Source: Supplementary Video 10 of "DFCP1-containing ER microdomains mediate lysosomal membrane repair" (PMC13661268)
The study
The authors damage lysosomes in cultured human cells, mainly with the compound LLOMe, which rapidly and specifically harms lysosome membranes, and test what the endoplasmic reticulum (ER), the lipid PI3P and the protein DFCP1 do afterwards. DFCP1 is an ATPase with an ER-targeting domain and two PI3P-binding FYVE domains, known from earlier work on ER domains during starvation.

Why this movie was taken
It is part of the basic description of DFCP1 in cells given LLOMe. Human U2OS cells lacking their own DFCP1 stably express DFCP1 tagged with mNeonGreen (mNG-DFCP1), and receive 250 µM LLOMe. There is one panel and one channel, which appears in inverted grey, so darker means more mNG-DFCP1. Lysosomes and ER are not labelled. Live imaging was on a DeltaVision OMX V4 microscope, one image every 30 s. The caption says 30 min, but the printed clock, apparently min:s, runs from 00:00 to 45:00. The moment of LLOMe addition is not stated in the caption. Scale bar 5 µm.

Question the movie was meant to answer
Does the distribution or shape of DFCP1-labelled structures change in cells given LLOMe, and if so, when and how?

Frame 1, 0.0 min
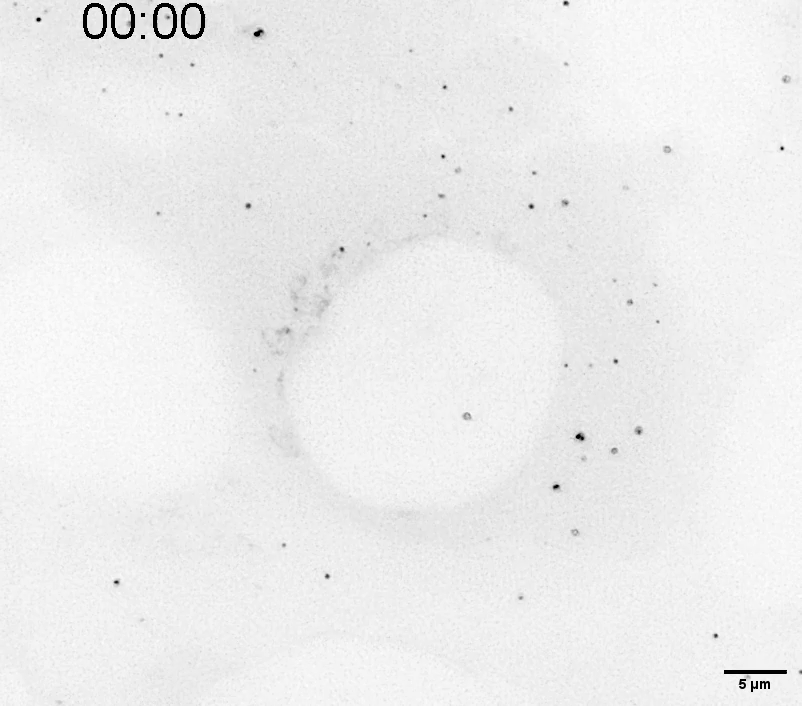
DFCP1 sits at rest in this U2OS cell as a mostly dispersed pool with a modest set of small membrane-bound sites. mNG-DFCP1 forms a faint haze through the cytoplasm, is largely excluded from the nucleus, and gathers weakly on a tangle of membranes along one side of the nuclear envelope. That tangle is probably Golgi or perinuclear ER, since DFCP1 is known from other work to visit both.

DFCP1 also marks scattered dots and a few hollow rings roughly half a micrometre across. The rings suggest that it coats the surface of something round, although a dot lying slightly out of focus can look the same. Lipid droplets, which DFCP1 is known to bind (PMC9881219), and small PI3P-positive ER domains (omegasomes) are both candidates, and this single channel cannot separate them. The ring within the nuclear outline probably lies above or below the nucleus.

During starvation, the ER-targeting domain and FYVE domains together place DFCP1 where ER meets PI3P, which marks sites of autophagosome formation (PMC10329651). LLOMe enters lysosomes, where cathepsin C polymerises it into membrane-damaging chains. The experiment asks whether that injury redirects DFCP1 to new sites or reshapes the structures it labels. Nothing here suggests widespread recruitment yet, although the time of LLOMe addition is unstated, so I treat this as a starting state rather than a proven untreated one.

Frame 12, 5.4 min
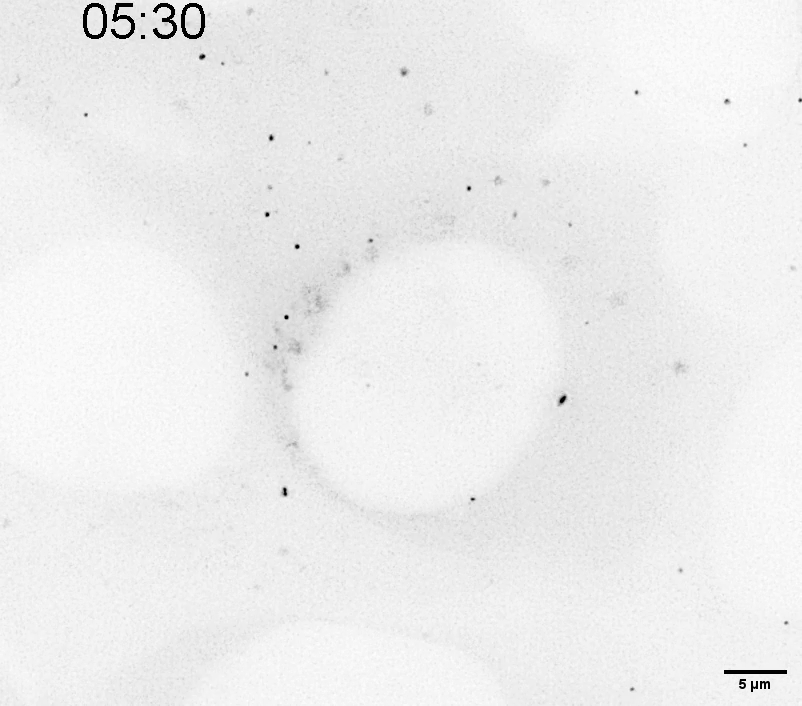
DFCP1 stays in the same general arrangement for the first four and a half minutes: a dispersed pool, the weak perinuclear tangle and a steady 55–60 small sites across the field. Many dots change position between images, as membrane-bound structures carried or jostled in the cytoplasm would, while the one overlying the nucleus stays put. That structure alternates between a ring and a compact dot (a dot at 03:30, a ring at 04:00, a dot again at 04:30). Movement of a single small site through focus would do this, so a ring alone does not prove a coated round surface. A dense site also settles at the nuclear edge opposite the tangle from about 03:30.

Between 4.5 and 5.5 min, about a fifth of the dots vanish, including the one over the nucleus, while diffuse patches appear and the tangle blurs. So sudden and cell-wide a change probably reflects a focal shift, perhaps when LLOMe was added, rather than DFCP1 release. Rapid redistribution is not excluded, but I see no convincing recruitment to new sites yet.

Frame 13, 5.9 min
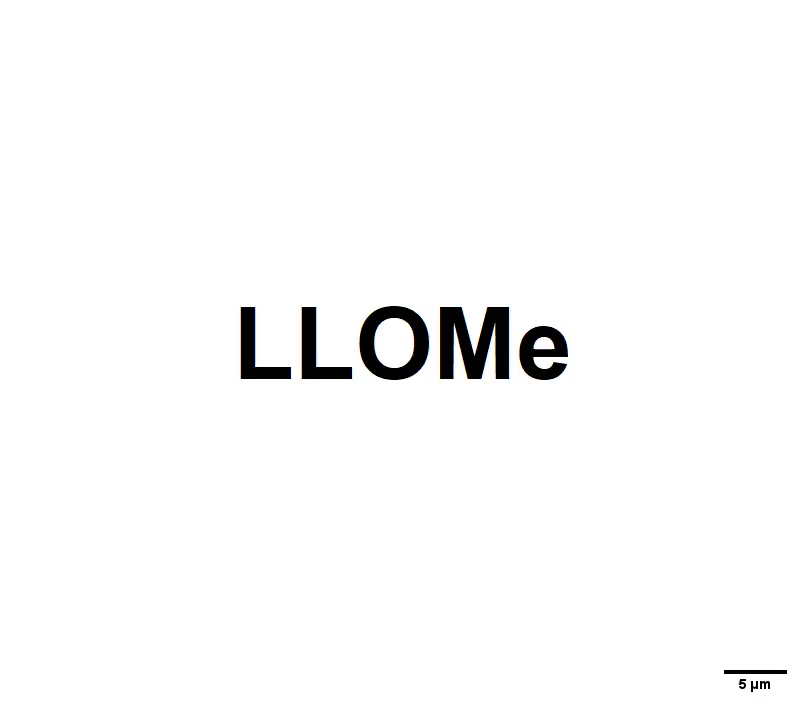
The cells now receive LLOMe: the card announcing it replaces the image just after 05:30, so no mNG-DFCP1 can be read at this moment. This makes everything before it the untreated state, with DFCP1 mostly dispersed, weakly gathered beside the nucleus and concentrated in a modest number of compact dots. Those dots therefore do not require LLOMe. The fading of many dots and blurring of the tangle between 4.5 and 5.5 min came before the card, so I withdraw my suggestion that LLOMe addition caused it; a focal shift remains the likelier cause.

In other work, LLOMe reaches lysosomes and cathepsin C converts it into membrane-damaging polymers within minutes. Any DFCP1 response should therefore follow a short lag, set by uptake, injury and whatever lipid or ER signals come after. The card carries no clock, so the exact addition time, and any pause in imaging, remain uncertain.

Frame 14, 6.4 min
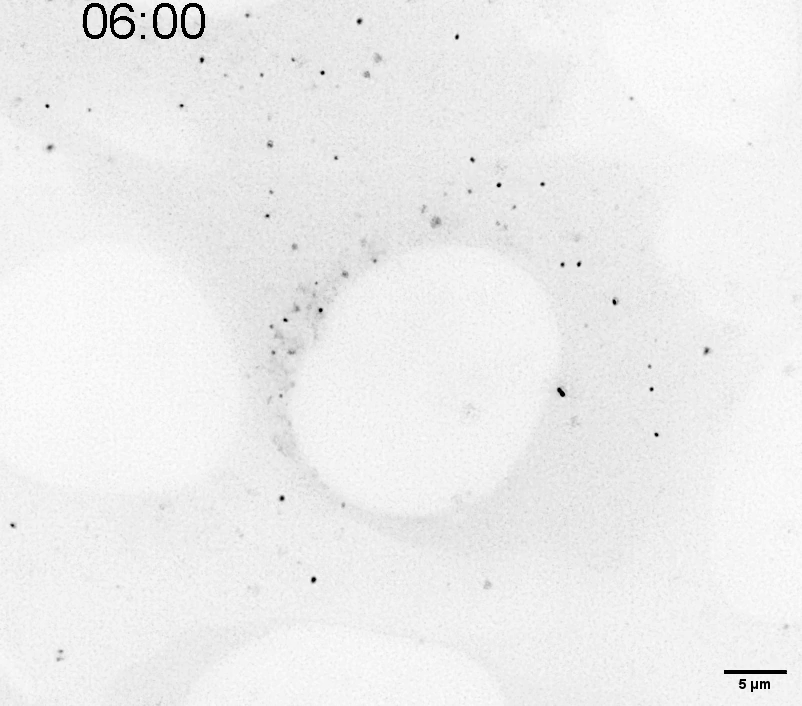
In the first image after the LLOMe card, DFCP1 remains mostly dispersed, with no mass recruitment to new membranes. Sharp mNG-DFCP1 dots are again scattered through the cytoplasm, and the weak perinuclear tangle is resolved once more. Their return supports a focal shift, rather than DFCP1 release, as the cause of the earlier fading. The optical plane may not match the original one, so dot counts across the card are not a safe measure of response.

A dense short rod, or two touching dots, lies at the nuclear edge opposite the tangle. It was already there before the card, as a dense and slightly elongated site at 05:00–05:30, so short elongated DFCP1 structures do not require LLOMe. A few paler, granular clusters sit near the nucleus. These could be small DFCP1-coated membranes grouped together, but similar diffuse patches existed before LLOMe, so I cannot call them a response.

The clock resumes at 06:00, one interval after 05:30. If it tracks real time, LLOMe has probably had too little time to injure many lysosomes.

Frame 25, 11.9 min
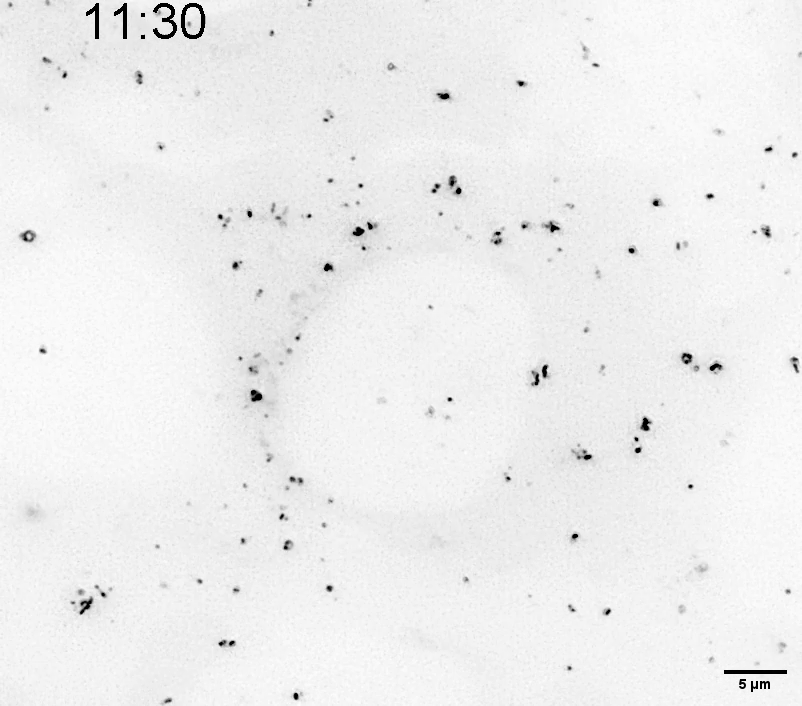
DFCP1 is now concentrating on membranes across the field, the first convincing change since LLOMe. It builds in two steps. The number of small dots rises first, from about 55–60 before LLOMe to about 100 by 07:00, although part of that could be a change of focal plane. The sites stay mostly small until about 08:30, and then DFCP1 loads onto them: the summed signal on membranes grows about threefold between 08:30 and 11:30. By then many sites are clusters and short curved assemblies 1–2 µm across, both beside the nucleus and toward the periphery. The diffuse pool and perinuclear tangle look weaker, as expected if DFCP1 moves from them onto these sites, though bleaching or a focal shift could contribute, since the nuclear outline has also softened.

Clustering of existing dots alone would not explain both more sites and more total signal, so recruitment is likely, with local grouping besides. The strong rise starts about three minutes after the card, which suits a response downstream of lysosome injury. Some sites form rings about 1 µm wide, a size that fits DFCP1 wrapping a lysosome or sitting on ER pressed against one. PI3P made there could hold its FYVE domains, but neither lysosomes, ER nor PI3P is labelled here.

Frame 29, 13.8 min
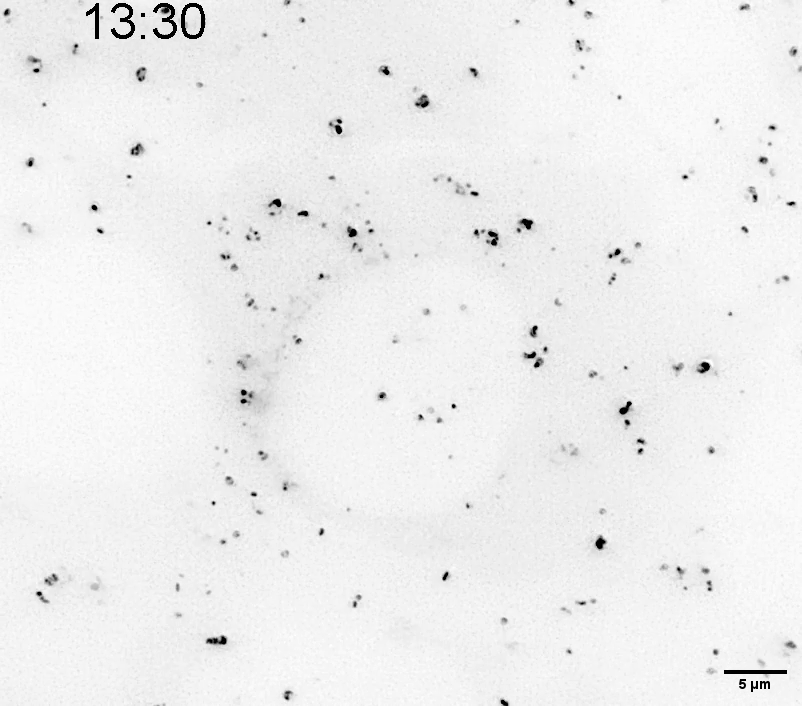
DFCP1 stays on its new membrane sites and keeps rearranging on them, so the response looks sustained but not static. Several sites gain mNG-DFCP1: a faint spot over the nucleus darkens, and small dots near the upper edge of the field become dense clusters. Others lose it. A dense ring about 1 µm wide at the far left narrows to a short rod by 13:00 and pales by 13:30, while a ring and a cluster to the right of the nucleus loosen into weak granular groups. Net recruitment is therefore slower or more uneven than during the earlier rise, and some of the gains and losses may be movement through focus.

Individual assemblies change shape within 30 s. Beside the nucleus, a paired rod separates into several short curved pieces that stay close together. Farther out, an arc thickens, appears as two bars, then becomes a dense comma. DFCP1 patches covering only part of a rounded organelle would look like this, probably where ER touches injured lysosomes. Rotating or clustered vesicles could too, so I cannot claim fission or constriction.

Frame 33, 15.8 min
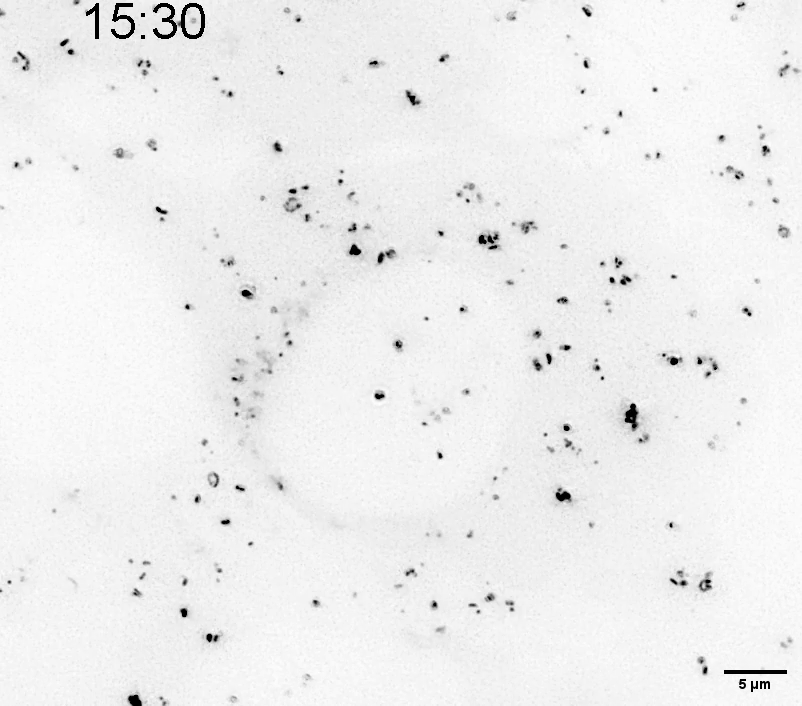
DFCP1 keeps accumulating on existing membrane sites while those sites group and reshape. To the right of the nucleus, a two-lobed assembly tightens, then lengthens over about 90 s into a dense, knobbly cluster roughly 2 µm long. Several small DFCP1 patches crowded on neighbouring membranes, probably ER against injured lysosomes, would look like this, but joining of nearby sites could contribute as much as fresh recruitment.

The weak granular group nearby darkens again from 15:00, so the loss I noted earlier was partly reversible or a focus effect. Two spots over the nucleus also strengthen, while a dense cluster above it opens into a paler ring with side dots. DFCP1 therefore seems to redistribute among sites without synchrony.

One dense site apparently shifts about 4 µm between 13:30 and 14:00, then stays near its new position and becomes two-lobed. If it is the same structure, this suggests transport along microtubules, so DFCP1-coated sites can remain mobile.

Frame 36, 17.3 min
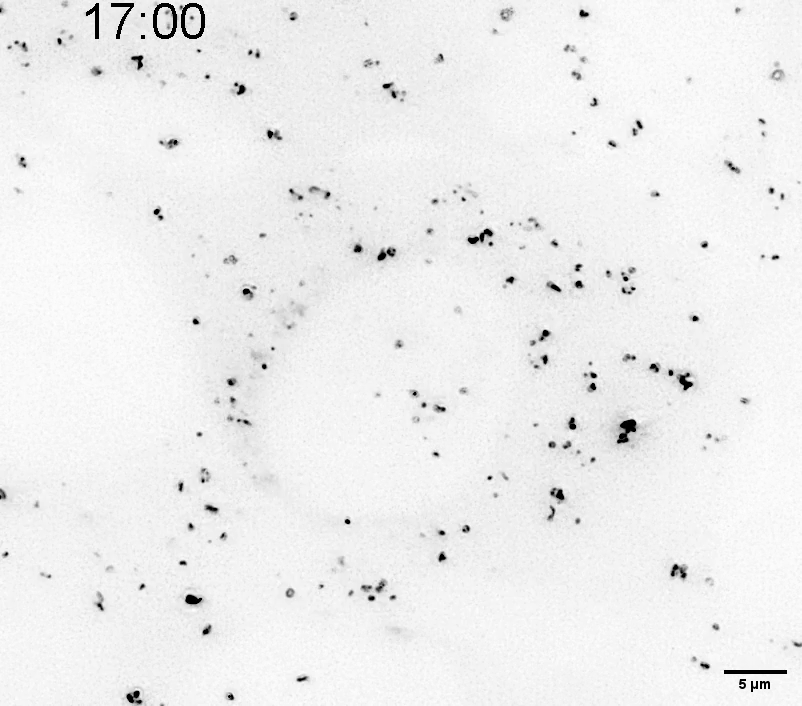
DFCP1 is still being added to membranes overall, more slowly than before, while it shifts among individual sites. The summed mNG-DFCP1 signal on sites rises by about a tenth between 15:30 and 17:00, although their number does not. Locally there are losses: two spots over the nucleus, which I reported strengthening, lose most of their mNG-DFCP1 by 16:00–17:00, so that gain was transient. A pale group close by sharpens into distinct dots over the same period. Opposite changes in neighbouring sites argue against a uniform focal shift and suggest local turnover of DFCP1 binding, perhaps following PI3P, though vertical movement of single organelles could mimic it.

Grouping continues to the right of the nucleus. The knobbly cluster folds into a denser mass with a side lobe, and a row of small sites near it rearranges into a dense cluster with a trailing chain. These changes fit DFCP1-coated membranes being moved together. The two-lobed site instead opens into a less compact form by 17:00, with a short curved piece beside it. That piece could have been drawn out from it or have arrived from a small neighbouring group, so fission is unproven.

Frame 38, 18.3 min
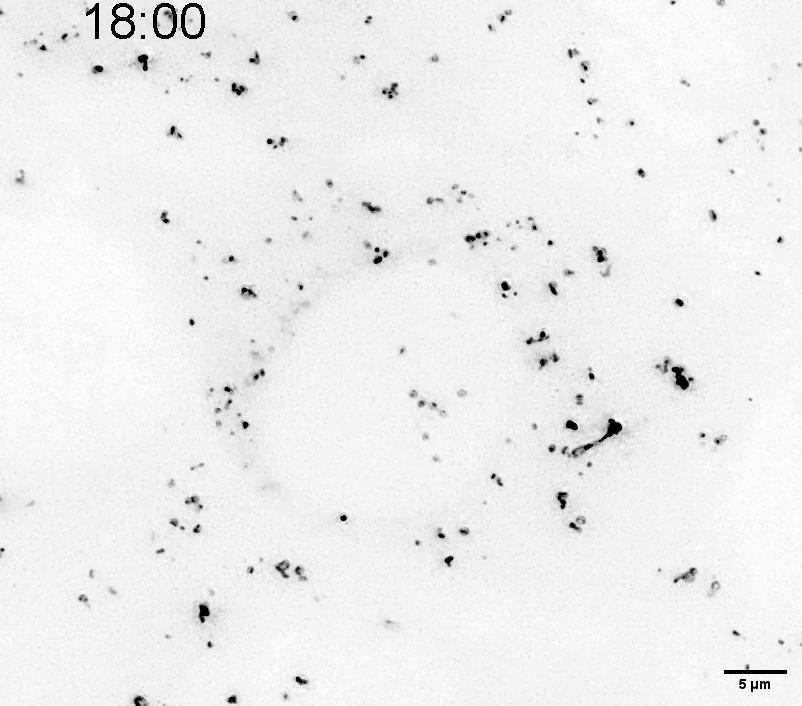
A DFCP1-coated membrane is being drawn out of the densest site to the right of the nucleus, the clearest shape change so far. Its side lobe is a short stub at 17:30, and by 18:00 a tail about 4 µm long runs broadly toward the nucleus, with a narrow neck and a paler, hollow far end. The remaining mass is smaller, so existing coated membrane was probably stretched rather than DFCP1 newly recruited.

Extension within 30 s suggests pulling by a motor on microtubules, or an attachment to a moving organelle. The direction would suit dynein, but microtubule polarity is not visible here. In other work, tubules from LLOMe-damaged lysosomes extend toward microtubule plus ends, probably by kinesin, and dynein helps retract them (PMC12459091). The tail could be such a tubule or an ER tubule. Its tip reaches small dots already present, so vesicles lining up remains possible. Nothing has visibly been cut off, and the narrow neck alone does not show DFCP1 constricting it.

Elsewhere, grouping continues: the trailing chain closes up against its dense cluster, and scattered dots above gather into a compact group with a faint curved tail.

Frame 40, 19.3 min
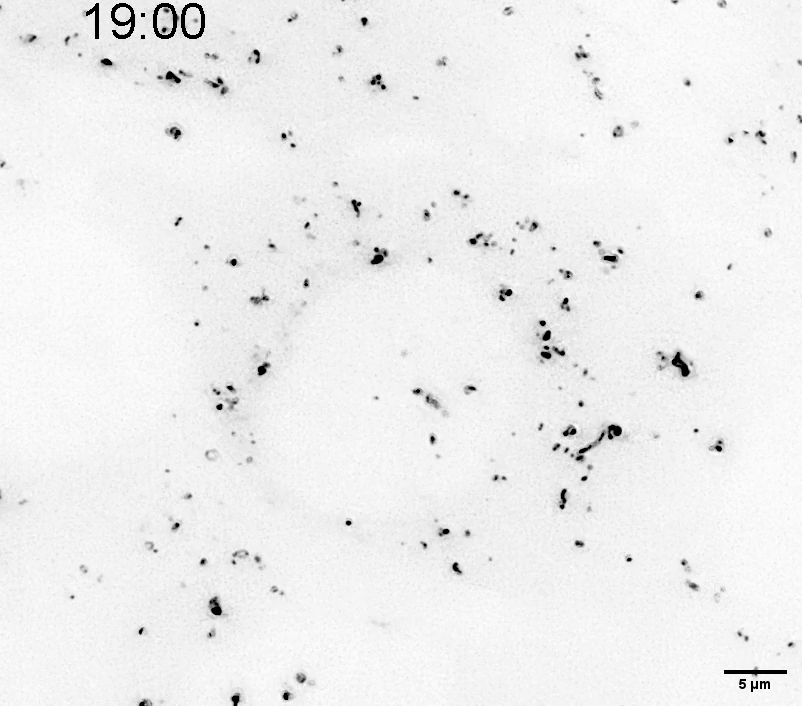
The drawn-out DFCP1-coated membrane holds for at least a minute, which makes a chance line-up of vesicles less likely. At 18:30 it is a slender, fairly even strand. By 19:00 it has bent and shortened to roughly 3 µm, and mNG-DFCP1 is uneven along it, with a denser far end and a very thin link to the dense site, which has curled into a hook. A tubule under tension that partly relaxes would look like this. Small dots sit around its tip, but some were there before, and no piece is seen to detach, so scission remains unproven.

Other sites are compacting. Two loose groups beside the nucleus become a tight column of dense pieces, and a trio above the nucleus draws into one mass. Sites over the nucleus darken again, the row there becoming a short streak, which supports reversible DFCP1 binding or movement through focus. Below the nucleus, one group apparently shifts about 3 µm outward and pales into rings, so gains remain local.

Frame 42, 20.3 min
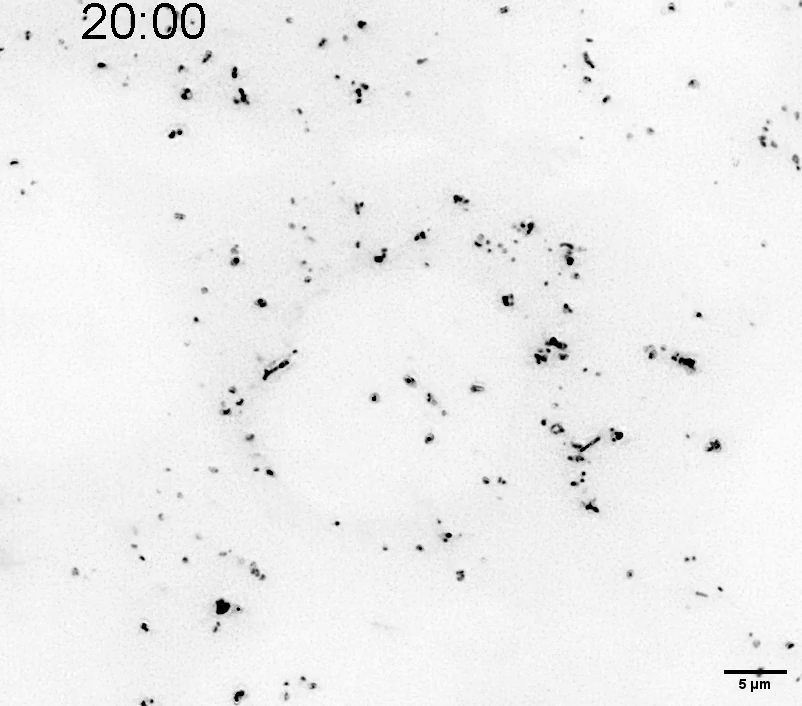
A stretched DFCP1-coated membrane has apparently come away from its parent site, the best candidate for fission so far. The thin link seen at 19:00 is gone at 19:30, and by 20:00 a straight, dense rod about 2 µm long lies roughly 1 µm from the remaining dense site. A tubule thinned under tension and cut or broken at its neck would do this. However, the gap shows only where mNG-DFCP1 is missing: a bare membrane bridge could persist, and DFCP1 could simply have left the neck. Whether its ATPase activity contributes cannot be judged here.

Elongation now recurs on the opposite side of the nucleus. A compact site becomes a rod about 2 µm long with two dense ends within 30 s, by 19:30, and a beaded strand about 2.5 µm long at 20:00, with a separate dot just beyond its tip. DFCP1 sites can thus be drawn out in more than one place, probably by cytoskeletal pulling. Other sites keep regrouping: the column beside the nucleus broadens into a dense cap with flanking clusters, while a site below and left of the nucleus compacts.

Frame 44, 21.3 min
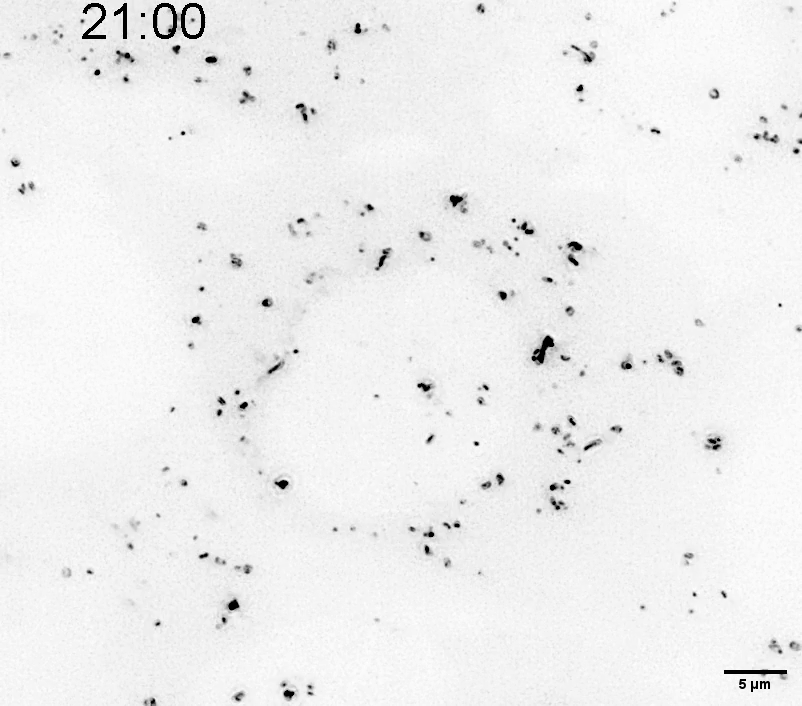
The separated DFCP1-coated rod stays apart from its parent site for another minute, which strengthens the case for fission, although an unlabelled bridge could remain. By 20:30 the rod shows a pale interior between two labelled edges, and at 21:00 mNG-DFCP1 is denser along one side. DFCP1 therefore probably coats or presses against an elongated compartment, so my picture of a simple thin tubule may be wrong. The parent site shrinks and pales, consistent with DFCP1 leaving it or with movement out of focus.

The strand on the opposite side of the nucleus shortens and fades. The dot beyond its tip was already distinct at 20:00 and nearly touches it at 20:30, so their separation at 21:00 is retraction or DFCP1 loss at that end and is not evidence of a second break. At the upper nuclear edge, another compact site lengthens into a rod of about 1.5 µm, so elongation recurs.

Grouping and dispersal continue together: the cap beside the nucleus condenses into a dense dumbbell about 2 µm long, while a peripheral cluster loosens into small rings.

